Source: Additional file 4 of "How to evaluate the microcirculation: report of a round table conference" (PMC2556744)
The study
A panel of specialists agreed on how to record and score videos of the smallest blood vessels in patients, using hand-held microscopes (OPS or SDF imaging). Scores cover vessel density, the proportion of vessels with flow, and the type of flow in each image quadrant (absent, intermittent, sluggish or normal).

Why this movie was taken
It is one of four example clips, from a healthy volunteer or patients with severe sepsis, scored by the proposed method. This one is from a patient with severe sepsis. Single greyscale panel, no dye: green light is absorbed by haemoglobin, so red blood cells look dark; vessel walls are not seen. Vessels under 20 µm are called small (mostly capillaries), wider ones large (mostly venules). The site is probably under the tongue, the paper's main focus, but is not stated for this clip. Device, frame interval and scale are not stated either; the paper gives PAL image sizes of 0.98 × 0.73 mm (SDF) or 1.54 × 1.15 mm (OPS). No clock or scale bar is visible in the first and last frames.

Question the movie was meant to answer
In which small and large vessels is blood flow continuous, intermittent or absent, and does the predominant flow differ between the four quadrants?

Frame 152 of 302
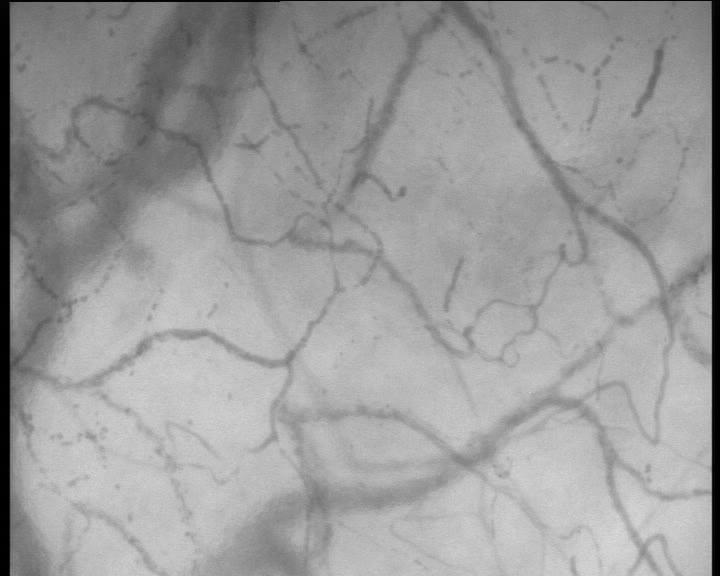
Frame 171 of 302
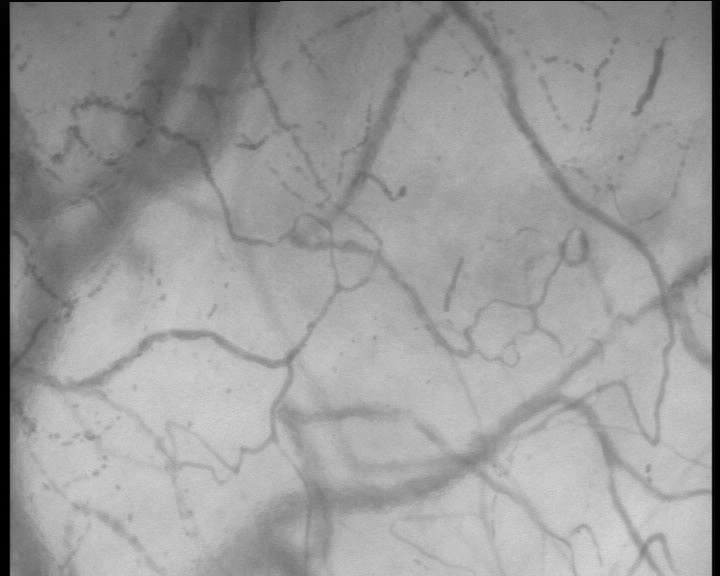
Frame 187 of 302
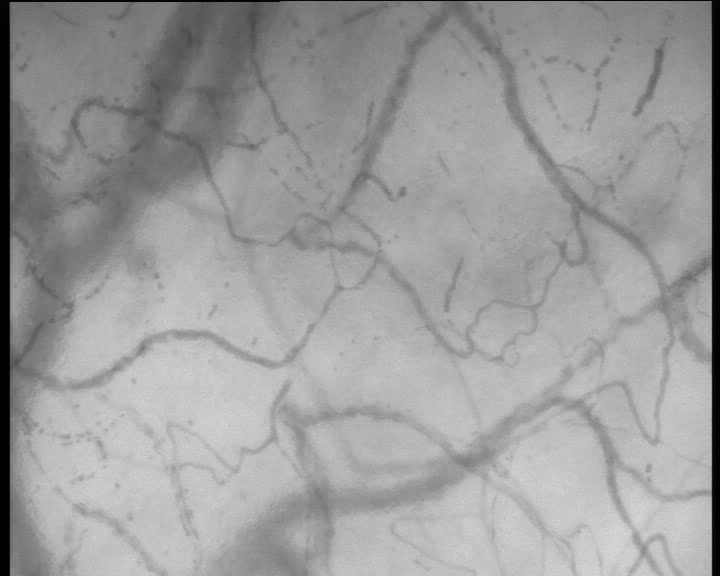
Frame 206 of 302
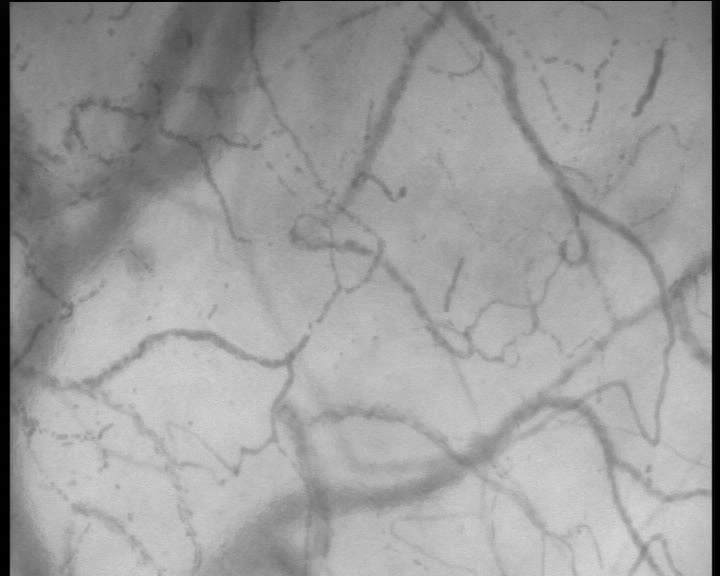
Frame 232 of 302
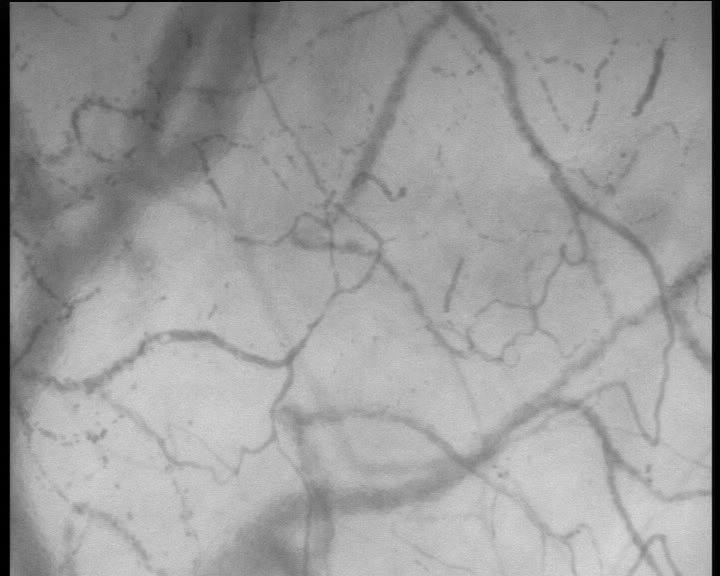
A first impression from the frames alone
A long-static branched red-cell cluster changes form, apparently joining the creeping capillary as its column runs out. From frame 1 to about 173 the cluster keeps nearly the same forked shape. By 181-198 it becomes a flatter, curved row. At 206-233 this row appears continuous with the creeping capillary while that capillary's column is breaking up, and by 241 little of it remains. The notes do not describe this. If the two connect, a stalled side branch may discharge only when the main path's cell content, and so its resistance, falls. That would make stasis here a reversible pressure balance, unlike the columns that never move. The connection and the causal order are inference from sparse frames.

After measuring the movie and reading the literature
A jammed capillary link restarts, then slows
In one movie from a septic patient, a tiny vessel jammed with red cells for about 165 frames starts to empty into a neighbouring capillary. It does so soon after another branch slows and well before the neighbour runs short of cells, but an earlier slowing of that branch released nothing.

The first reader saw a star-shaped clump of red cells, still for most of the movie, change shape and apparently join a neighbouring capillary. This is confirmed for the one cluster. Its darkness holds until about frame 190; cells then run unbroken into the neighbour, with no arrivals before frame 170 and six dark peaks after it at one point near the junction. Registration is good and no frames repeat.

The proposed trigger is not supported. Movement begins at about 150-170 and is clear after 170, whereas the cell-free gap enters the neighbour only at about 198-203 and nears the junction at 216-224. The one earlier gap, in frames 1-7, released nothing.

Tracing the vessels shows that the clump sits in a bridge. One supply near (327,220) feeds both the neighbour and a second capillary, arm A, and the bridge joins the two. Arm A halves its speed at frames 150-152, from 2.99 to 1.46 px/frame, and the bridge starts moving from its arm-A end. With the bridge open, the stem runs 2.3 times as fast as arm A beyond the fork, against 1.5 when shut, even at matched arm-A speed. That is where the flow goes; it is seen. What opened the bridge is not.

Several measurements speak against a simple switch. Arm A had two slow spells and only one was followed by release; frames 22-47 were equally slow and nothing opened. The neighbour below the junction speeds up at frame 140, about ten frames before arm A slows, so arm A's change is not shown to be first. After release, bridge, arm A and neighbour speed up and slow down together rather than in opposition (r=0.49 and 0.52). When arm A is slowest, at 247-301, the bridge slows too. Over the whole movie arm A and neighbour are not significantly opposed. A spontaneous loosening of the plug or a shared pressure change therefore remain real rivals. I put redistribution between the two daughters at about 50%.

The three other movies could not test it: the search found the known case but was not specific elsewhere. The source paper counts 14 intermittent small vessels in this clip and prints a still of the field in Figures 1 and 2; I found no mention of this event. Reversible stasis in sepsis is established, and a model of a redundant vessel between two branches allows stasis and flow in it. What remains is one traceable human example, with cause untested.

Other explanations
1. First reader's version: the main column running out releases the branch (about 5%). For: cells do enter that capillary while its column is broken. Against: release begins 30-50 frames before the gap nears the junction; 1 of 1 earlier gap (frames 1-7) released nothing.

2. Rise in shared driving pressure or fall in common outflow pressure (about 20%). For: main speed rises from 140; after release, link, main and arm A vary together. Against: arm A and its stem halve at 150-152 while the main capillary speeds up.

3. Plug loosening by itself, with no outside trigger (about 20%). For: same arm-A state failed at 22-47; slow creep of the plug for 150 frames before release. Against: release begins at the fork end, soon after the arm-A step, rather than at the plug. One event could coincide by chance.

4. Other depth, focus or registration artefact (under 2%). Against: continuous streaks through the junction, shifts of about 0.3 px or less.

5. Self-sustained oscillation of a network with a redundant link (under 5% as a separate cause). For: matching topology, two slow spells, hub refilling. Against: one release, no period.

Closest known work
PMC9270315 (passages opened): nearest. Model of two flow branches joined by a redundant vessel with zero-flow and non-zero-flow states and possible oscillations. Same: a link between two branches that can stand still or flow. Differs: mathematical, separate inlets, no packed-cell plug. Left as new: one traced human example, with the order of events; not the mechanism.

PMC3224481 (passages opened): in sepsis, stopped capillaries may be perfused minutes later and the reverse. Same: reversible stasis beside flowing vessels. Differs: no single-link timing.

PMC6750893 (passages opened): mouse brain and simulations; daughter velocities fluctuate in opposition at diverging forks. Differs: no stalled link.

PMC2556744 (source, opened): intermittent vessels counted only.

PMC13351919 and PMC11480766 (not opened; search abstracts): single red cells lingering at bifurcations.

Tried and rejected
- Gap in the main capillary as trigger: rejected on timing and by the gap at frames 1-7.
- Arm-A slowing as sufficient trigger: 1 of 2 spells only.
- Arm-A slowing as first event: main speed below the junction changes about 10 frames earlier.
- Trade-off after release: link and arm A correlate positively (r=0.67 in 200-300; 0.49 in 177-300).
- Ratio as a slow-speed artefact: tested by speed matching; difference remains (1.51 against 2.29). It stays 1.7-1.9 late on, when the link is slow.
- My earlier statement that the whole link moved together: withdrawn; the tip side lags the fork end.
- First velocity search hit its limit, widened in 11 and 33. Link velocities before 170 have low scores, so near-stasis rests on kymograph features, tip position and displacement.
- Tip tracking fails after frame 205. Stationary-stick control gave mostly low-score scatter, except 0.5-0.65 in the first 30 frames.
- First cross-movie detector missed the known case; the revised one found it but was not specific.
- No real times: frame interval not stated.

